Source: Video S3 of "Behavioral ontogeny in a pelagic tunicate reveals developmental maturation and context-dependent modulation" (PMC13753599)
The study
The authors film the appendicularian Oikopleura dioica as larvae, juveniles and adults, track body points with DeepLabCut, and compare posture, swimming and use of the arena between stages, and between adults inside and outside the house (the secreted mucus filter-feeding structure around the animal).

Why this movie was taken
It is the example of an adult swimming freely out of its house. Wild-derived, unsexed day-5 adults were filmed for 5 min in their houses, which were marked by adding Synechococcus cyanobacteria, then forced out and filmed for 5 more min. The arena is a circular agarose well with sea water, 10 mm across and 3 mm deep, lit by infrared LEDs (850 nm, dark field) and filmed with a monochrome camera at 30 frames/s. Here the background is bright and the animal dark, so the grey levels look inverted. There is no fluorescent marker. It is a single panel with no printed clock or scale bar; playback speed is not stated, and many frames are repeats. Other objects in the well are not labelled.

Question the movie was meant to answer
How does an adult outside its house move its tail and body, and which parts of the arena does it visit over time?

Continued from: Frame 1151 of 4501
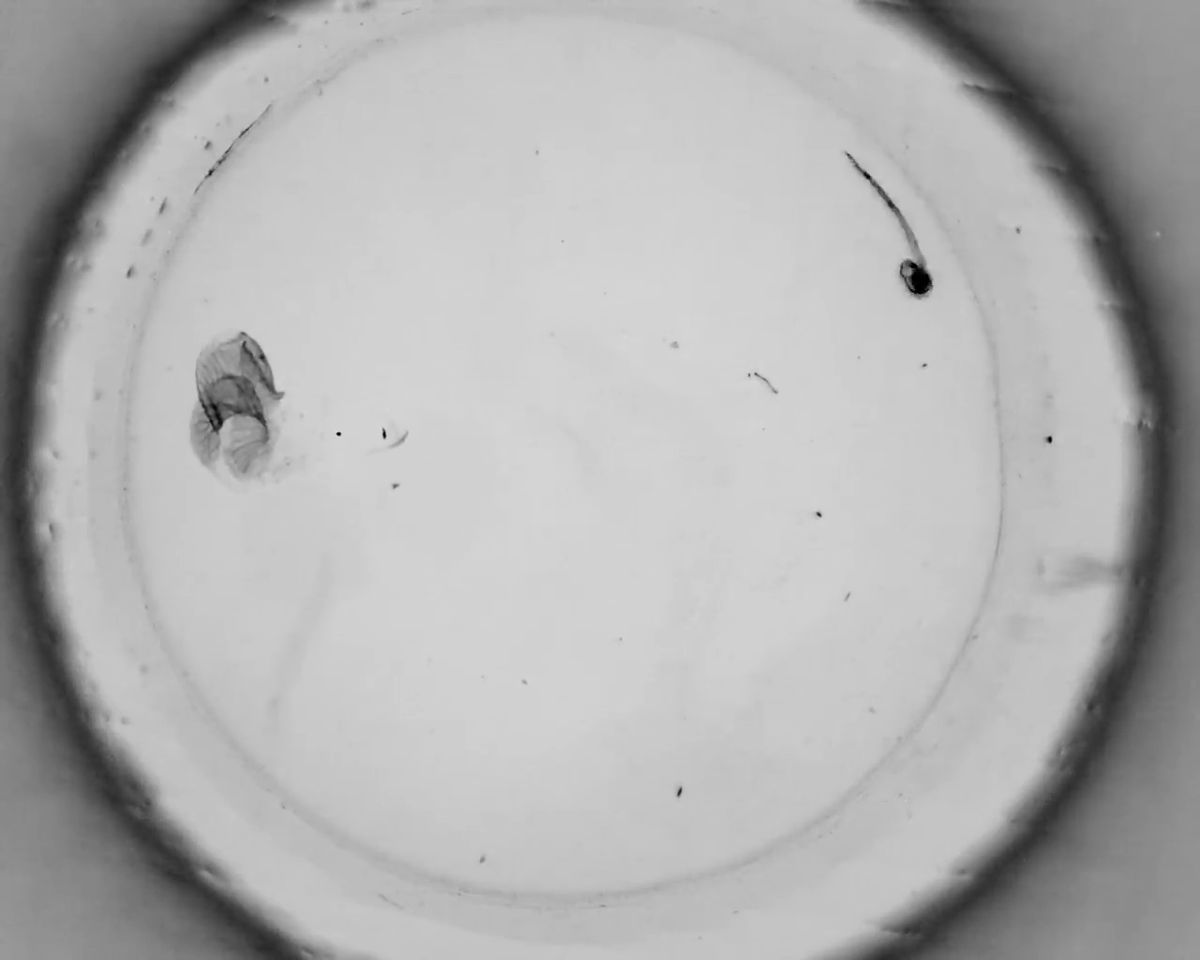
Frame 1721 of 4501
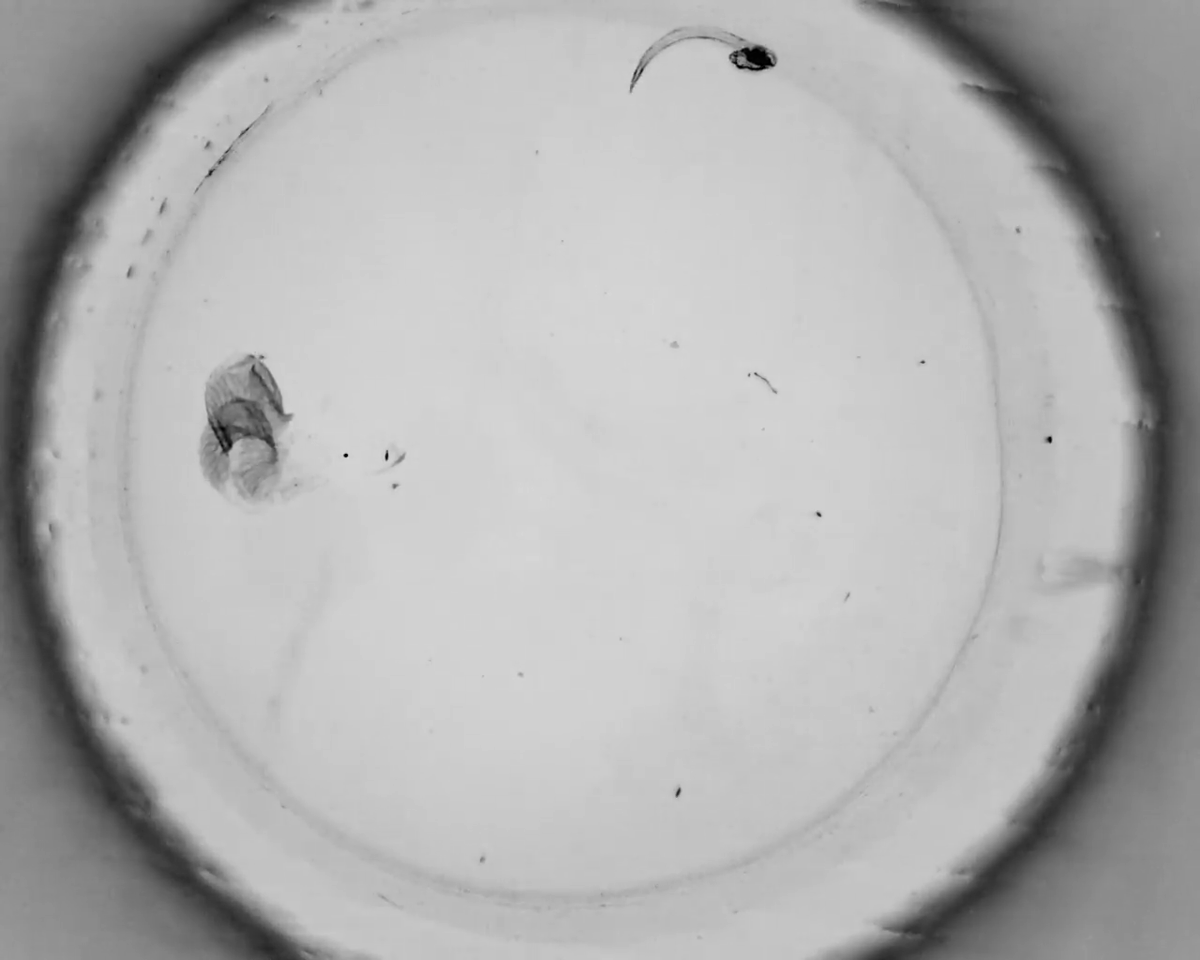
The adult alternates long holds with fast crossings, returning mostly to the margin on the side away from the house. Beside that wall it holds for about 100 frames, slipping tailward by more than half a trunk length while its tail curls. It then crosses to the wall beyond the house, where over another 100 frames its trunk slides tailward along the margin by about one and a half trunk lengths as the tail bends into a deep hook. These bends deepen slowly and without a turn, so sustained one-sided muscle tension or passive slack, with the animal drifting or sinking, fits better than a steering stroke.

It next dashes back to the far side, holds again, and crosses the middle of the well to another stretch of margin. Almost all its sampled positions lie in the outer quarter of the well's radius, which strengthens wall-following, although deflection by the small well remains possible.

Rapid beating gains support: in an early short run the tail looks smeared and faint while the trunk stays sharp, as expected if the lateral muscle bands sweep it quickly, though twisting may add to this.

The house stays almost still during the animal's long hold nearby and shifts mainly with its departure and the later crossing, carrying its mucus-tethered specks. Wake flow probably moves it.

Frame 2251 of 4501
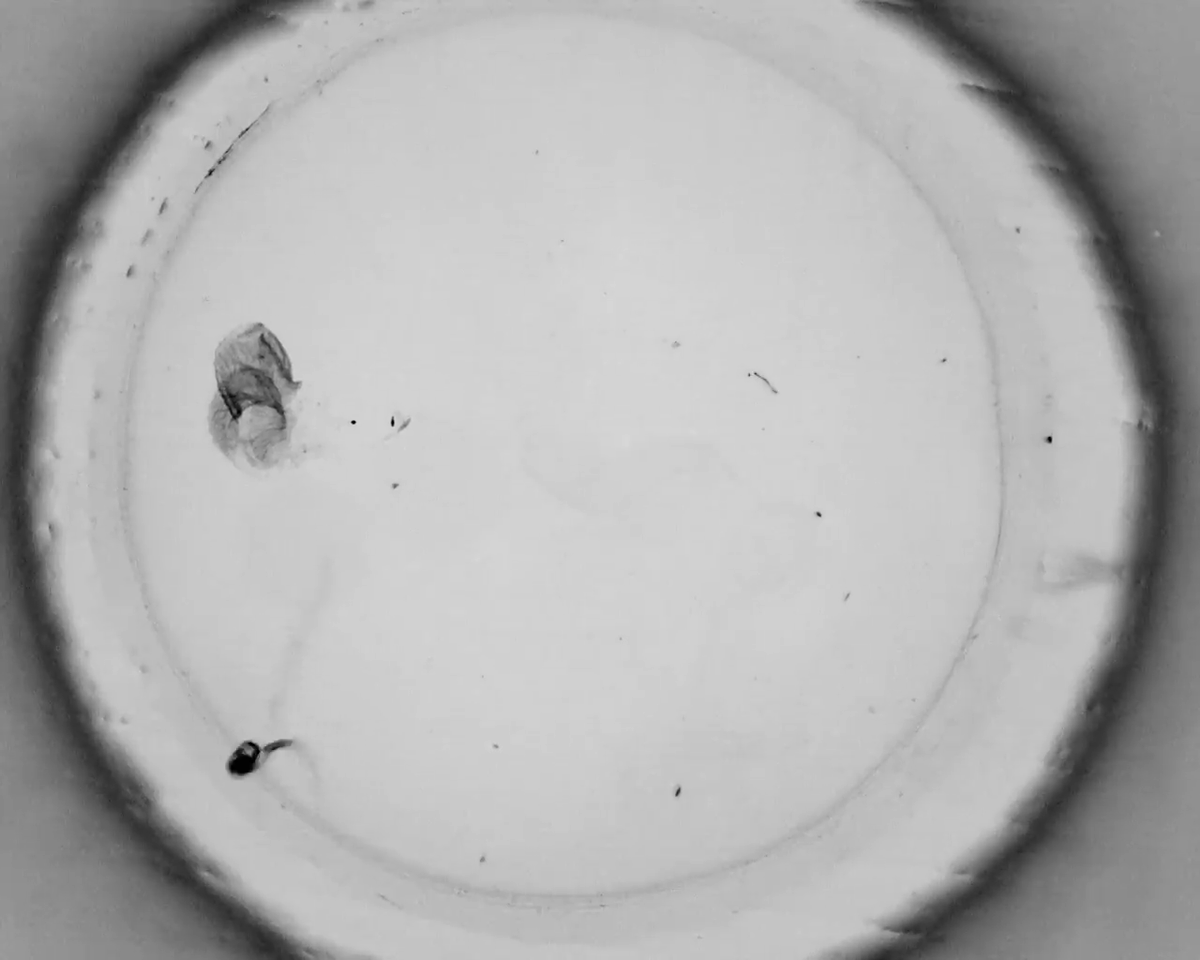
The adult keeps circulating along the wall, but first makes a long stop against the house. Near the far wall its tail rolls into a ring around the trunk between two runs. It then enters the gap beside the house, drifts, and holds for about 50 frames with its trunk overlapping the house's wall-facing edge and its tail bent sharply at the base. The trunk looks round, as if seen end-on, so the animal has probably tilted. The image cannot show its depth relative to the house, and no entry is seen.

It then dashes to the opposite margin, where its heading turns almost around, and continues in one direction around the well, with pauses, until it passes the gap again. This consistent direction strengthens wall-following, though the wall may deflect it. Past the gap it turns back and finally swings toward the wall with its tail hooked, the base dark and the far part nearly invisible; one-sided muscle contraction probably steers this turn while the tail twists or moves fast.

The house moves mainly around the two passes through the gap and barely between them. On the second it shifts opposite to the animal's travel, as expected if the tail pushes water backward. Two specks follow it while another stays put, again favouring mucus tethering.

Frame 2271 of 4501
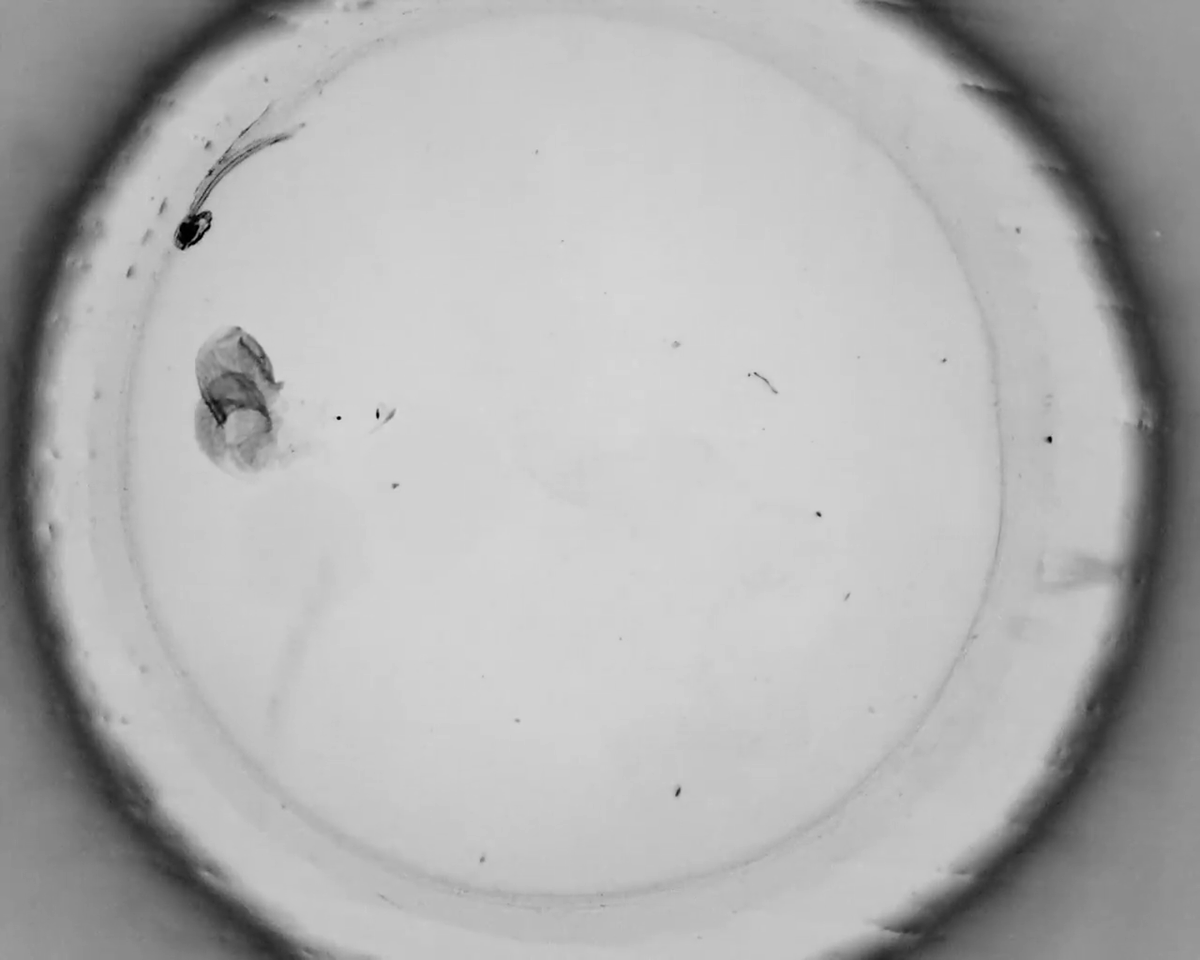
The adult completes another fast wall-side run, reorients and then nearly stops, repeating its burst-and-pause pattern. From its hooked position it covers more than half the well's width and reappears at the wall beyond the house. There the tail is smeared and curled on the house side while the trunk stays fairly sharp, further support for rapid beating by the lateral muscle bands.

The tail next extends from the trunk's other side, away from the house, in a smooth arc. The animal probably made a half turn, but the trunk's long axis stays similarly aligned, so the tail may instead have swung about its insertion. The trunk then holds its place while the tail end bends slightly: low drive or sustained tension rather than strong propulsion. Parallel lines along the now sharp tail probably mark the notochord and flanking muscle.

The house shifts toward the wall mainly during the run, with its attached-looking specks, then settles. This sideways shift suggests wake direction is more complex than a simple backward push.

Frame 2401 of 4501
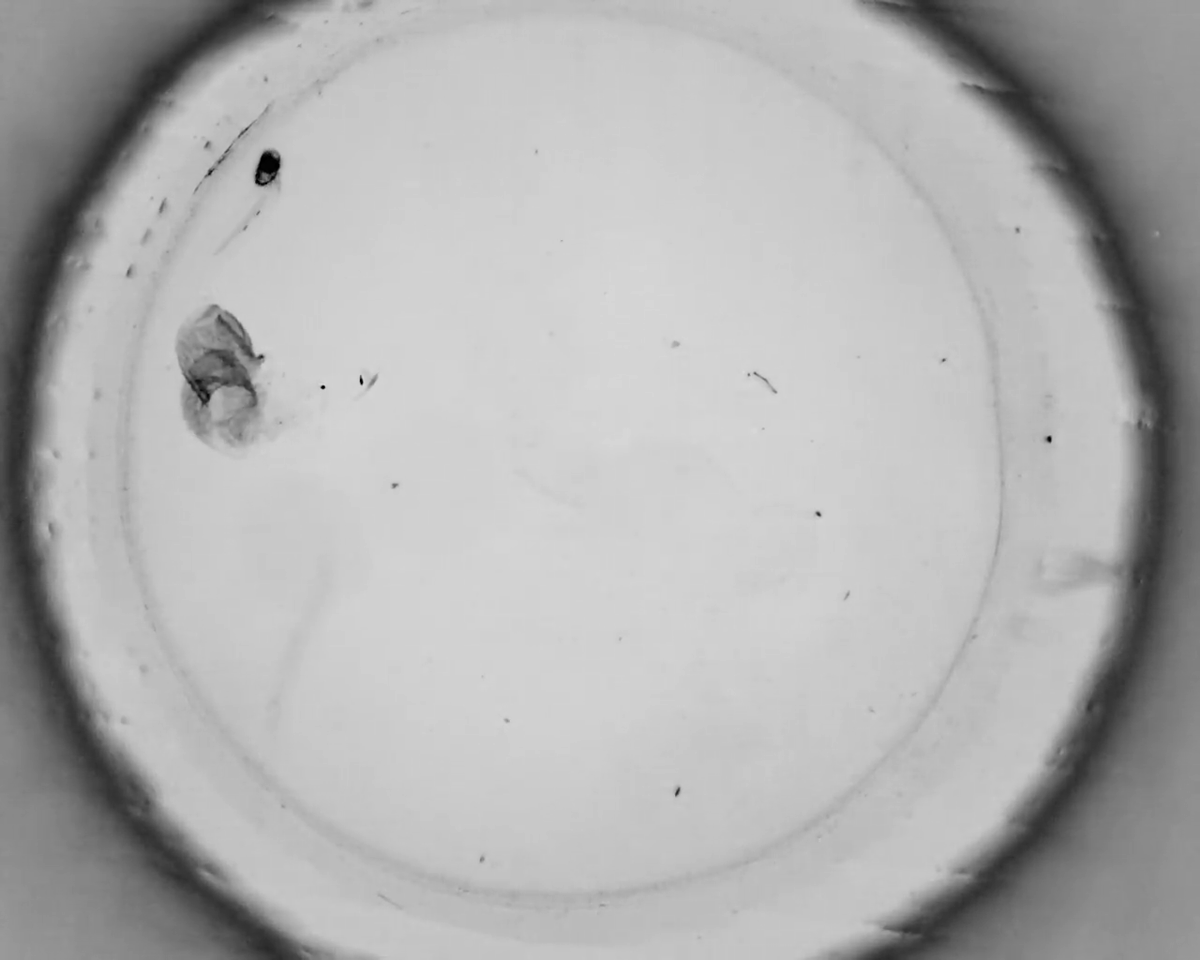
The adult creeps toward the house, holds a bent posture beside it, then turns back. It first advances less than about two trunk lengths, trunk first, with its tail trailing in a sharp arc. Near the house, it keeps almost the same place and pose across two views: the tail base is nearly invisible, while the far part forms a dark crosswise bar. This persistence favours sustained one-sided muscle tension plus twisting over a passing beat. The trunk is blurred in both views while the house stays sharp, so the animal has probably tilted or changed depth.

It next appears facing away, trunk near where the bent tail end lay and tail pointing at the house: a turn within about one body length. It pauses, then moves off slowly with its tail nearly straight and faint, probably under gentle drive.

The house stays put during the approach but shifts wallward and after the departing swimmer at the turn, with its tethered specks; suction from the turn or brief contact could explain this. Neither approach nor retreat shows re-entry.

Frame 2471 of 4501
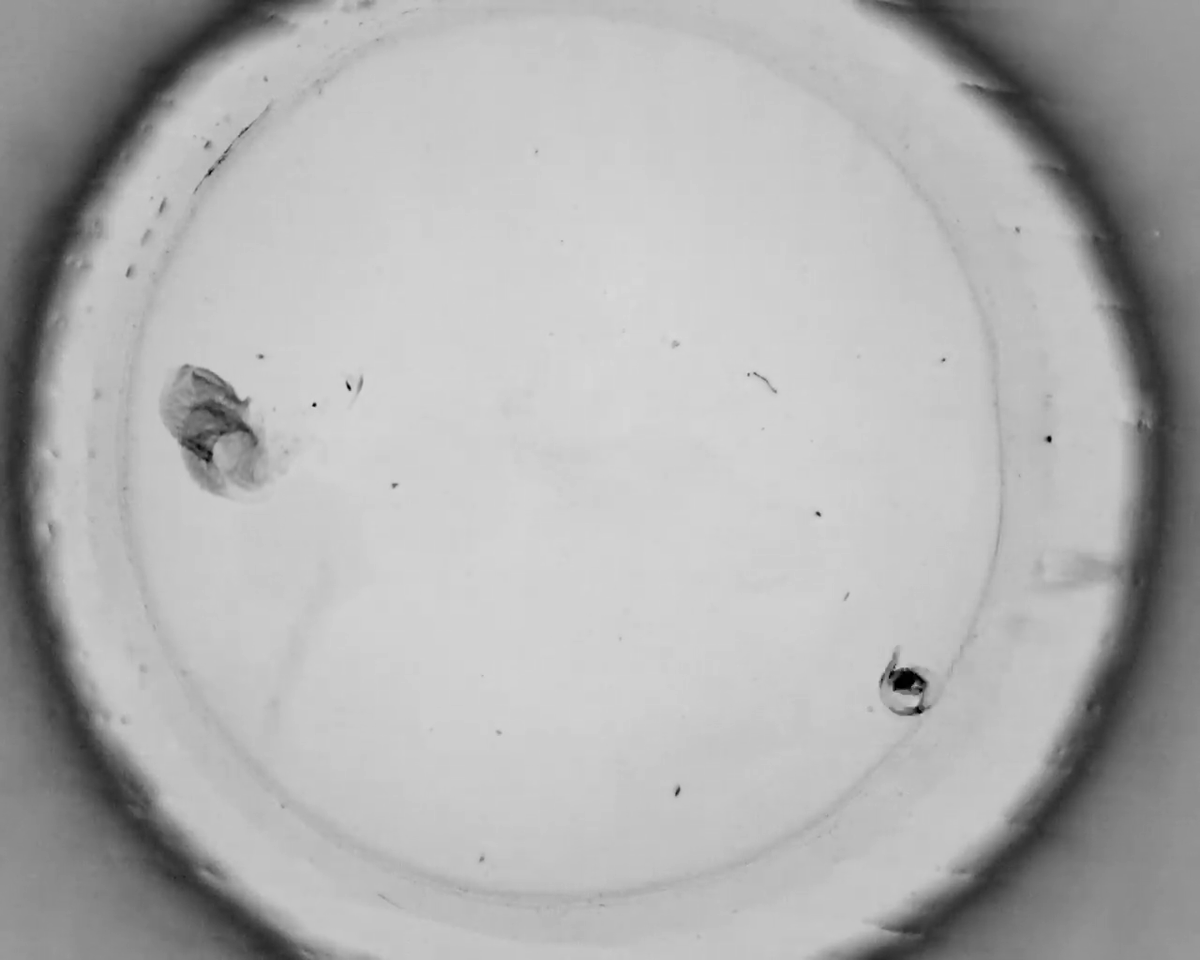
The adult stops again, then releases a series of fast runs. Just beyond the house it holds its place across three views with its trunk angled and its tail faint and apparently shortened, probably foreshortened by tilting or twisting under low motor drive. It next appears in open water beyond the house's other end, trunk leading toward the wall and tail in a broad U, then at the upper margin with its tail along the wall, and finally at the opposite margin. Alternating contractions of the lateral muscle bands probably powered these crossings.

There the tail coils almost completely around the trunk, the tightest bend so far. Strong one-sided contraction, perhaps for a reversal, could produce it; one view cannot show how long it lasts.

The house stays still until the animal passes it toward the upper margin, then slides and turns by about 20 degrees opposite to that heading, and continues after it leaves, supporting wake flow. Its two nearby specks swing through the same angle at an unchanged distance, so house and specks turn as one body, probably joined by mucus; one speck at its edge is left behind and is loose.

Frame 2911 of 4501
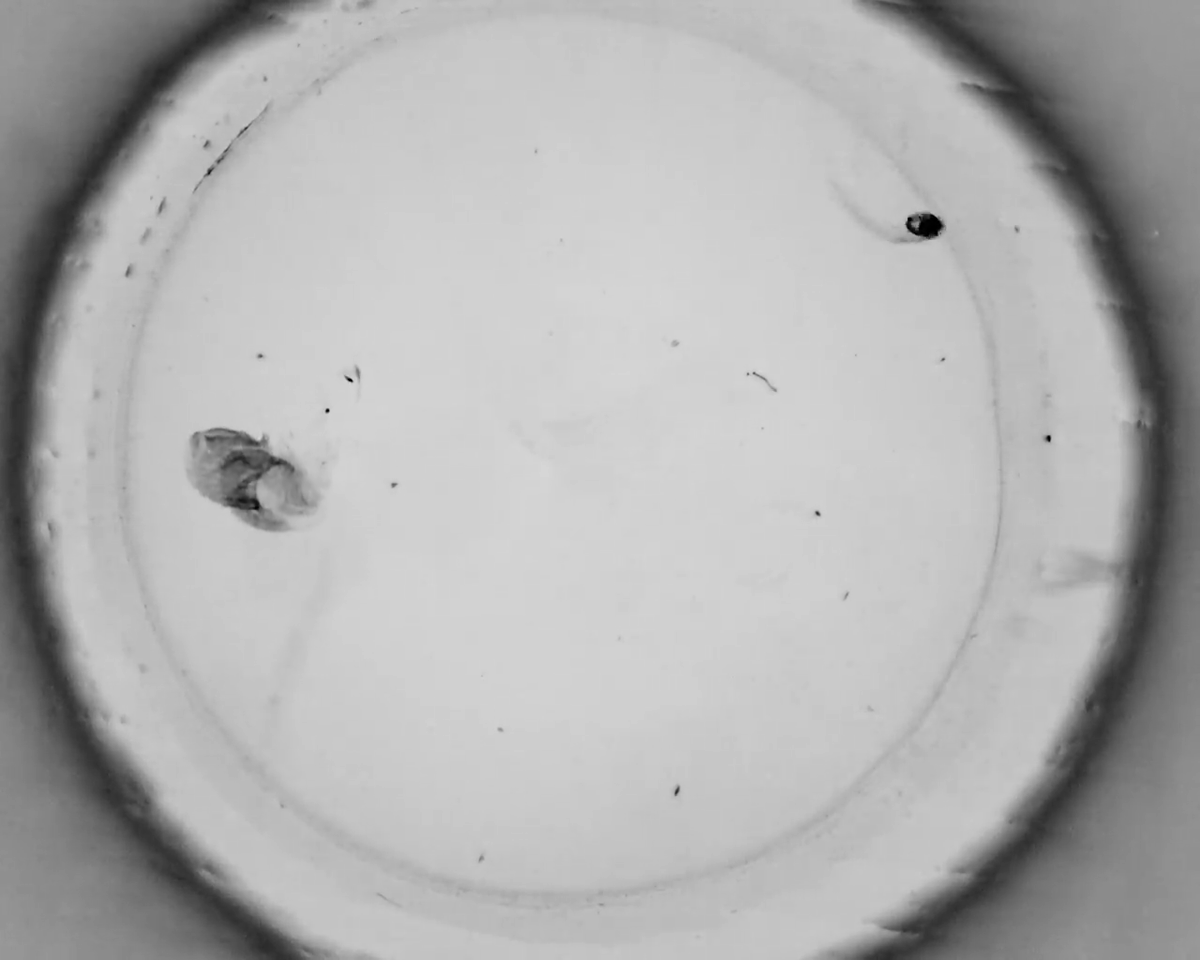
The adult uncoils almost at once and swims mainly in the half well away from the house, much of it through open water, so wall-following is a frequent habit at most. Eight frames after the coil its tail is nearly straight and its trunk points back up the well, so the coil was a brief, strong one-sided contraction and probably part of a reversal. A new hook then forms after an advance of about two trunk lengths and persists for some 30 frames while the trunk holds, a slow bend of a different kind. The tail rolls into a ring once more between two runs, after which heading is much as before, so a coil need not leave the animal reversed.

Tail bends on the open-water legs are mostly shallow, and the tail nearly fades on some, fitting rapid beating or twisting. The adult pauses in open water, then crosses into the gap between house and wall, holds briefly, moves close against the house's edge and swims on to the far wall.

The house stays almost still until that close pass, then slides inward and turns by about 30 degrees; contact or wake could drive this. Its two specks turn by the same angle at constant distance, so they are carried with it, probably in its mucus.

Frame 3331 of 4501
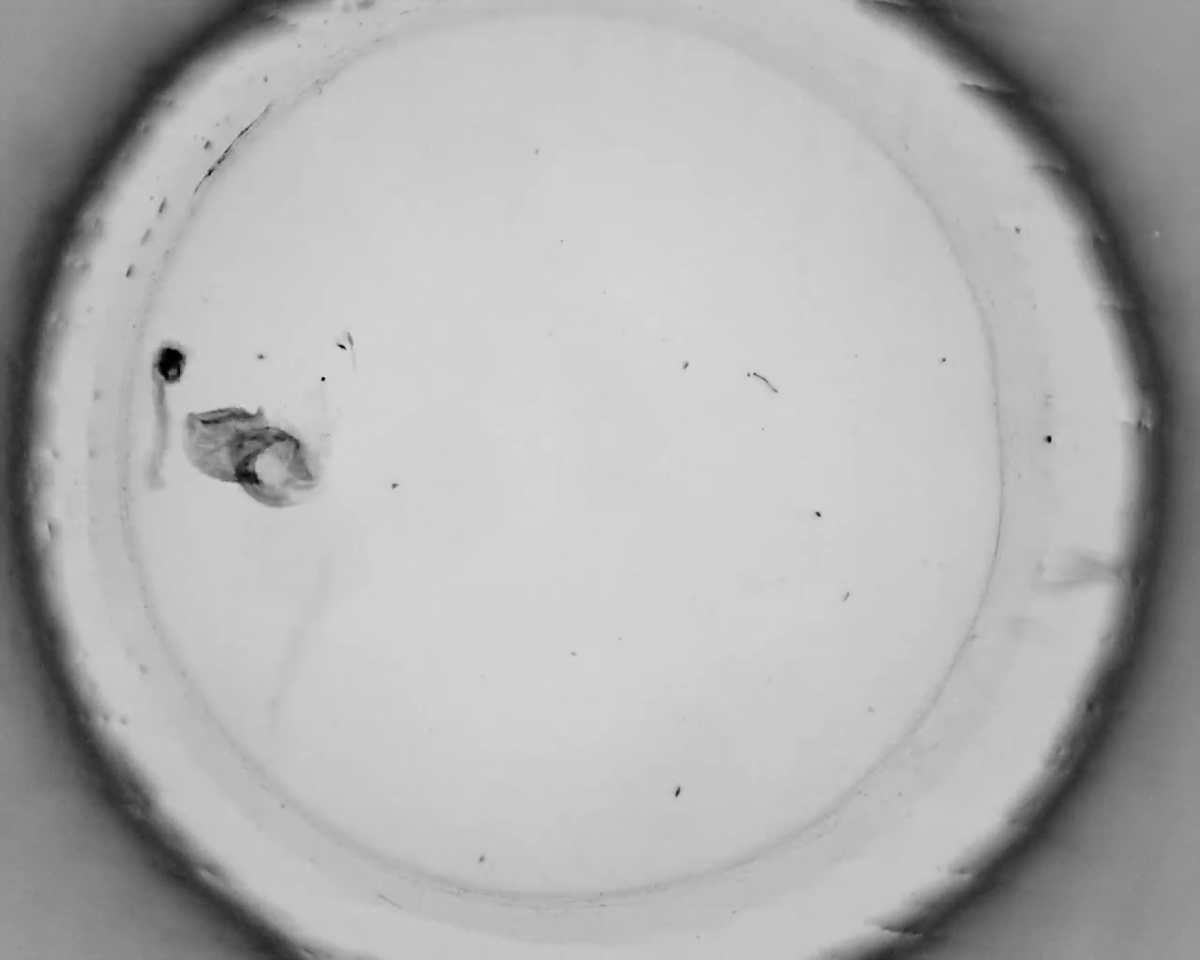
The adult alternates holds with long runs, and its route again mixes open water with the margin. It advances along the wall, runs to another stretch of margin, then turns inward with its tail in a deep C. The tail opens as it moves off trunk-first, and the animal stops with only its tail end bent crosswise. The C-bend during fast turning fits one-sided contraction of a lateral muscle band for steering; the crosswise end, kept while the trunk is nearly still, fits sustained tension or slack.

It then pauses in open water, dashes to the lower margin, heads away from it with a gentle S-shaped tail, pauses in open water once more, and finally appears in the gap between house and wall, tail trailing nearly straight. Rhythmic beating probably powers the long legs, though beats stay unresolved.

The house is still through most of this, creeps during the dash to the lower margin even though the swimmer is about half a well away, then shifts and rotates most around the final pass, in the swimmer's direction. A far-reaching wake, and at the end perhaps contact, could explain that. Two specks move with it while closer-lying debris stays put, strengthening the mucus-tether idea. The adult remains outside.

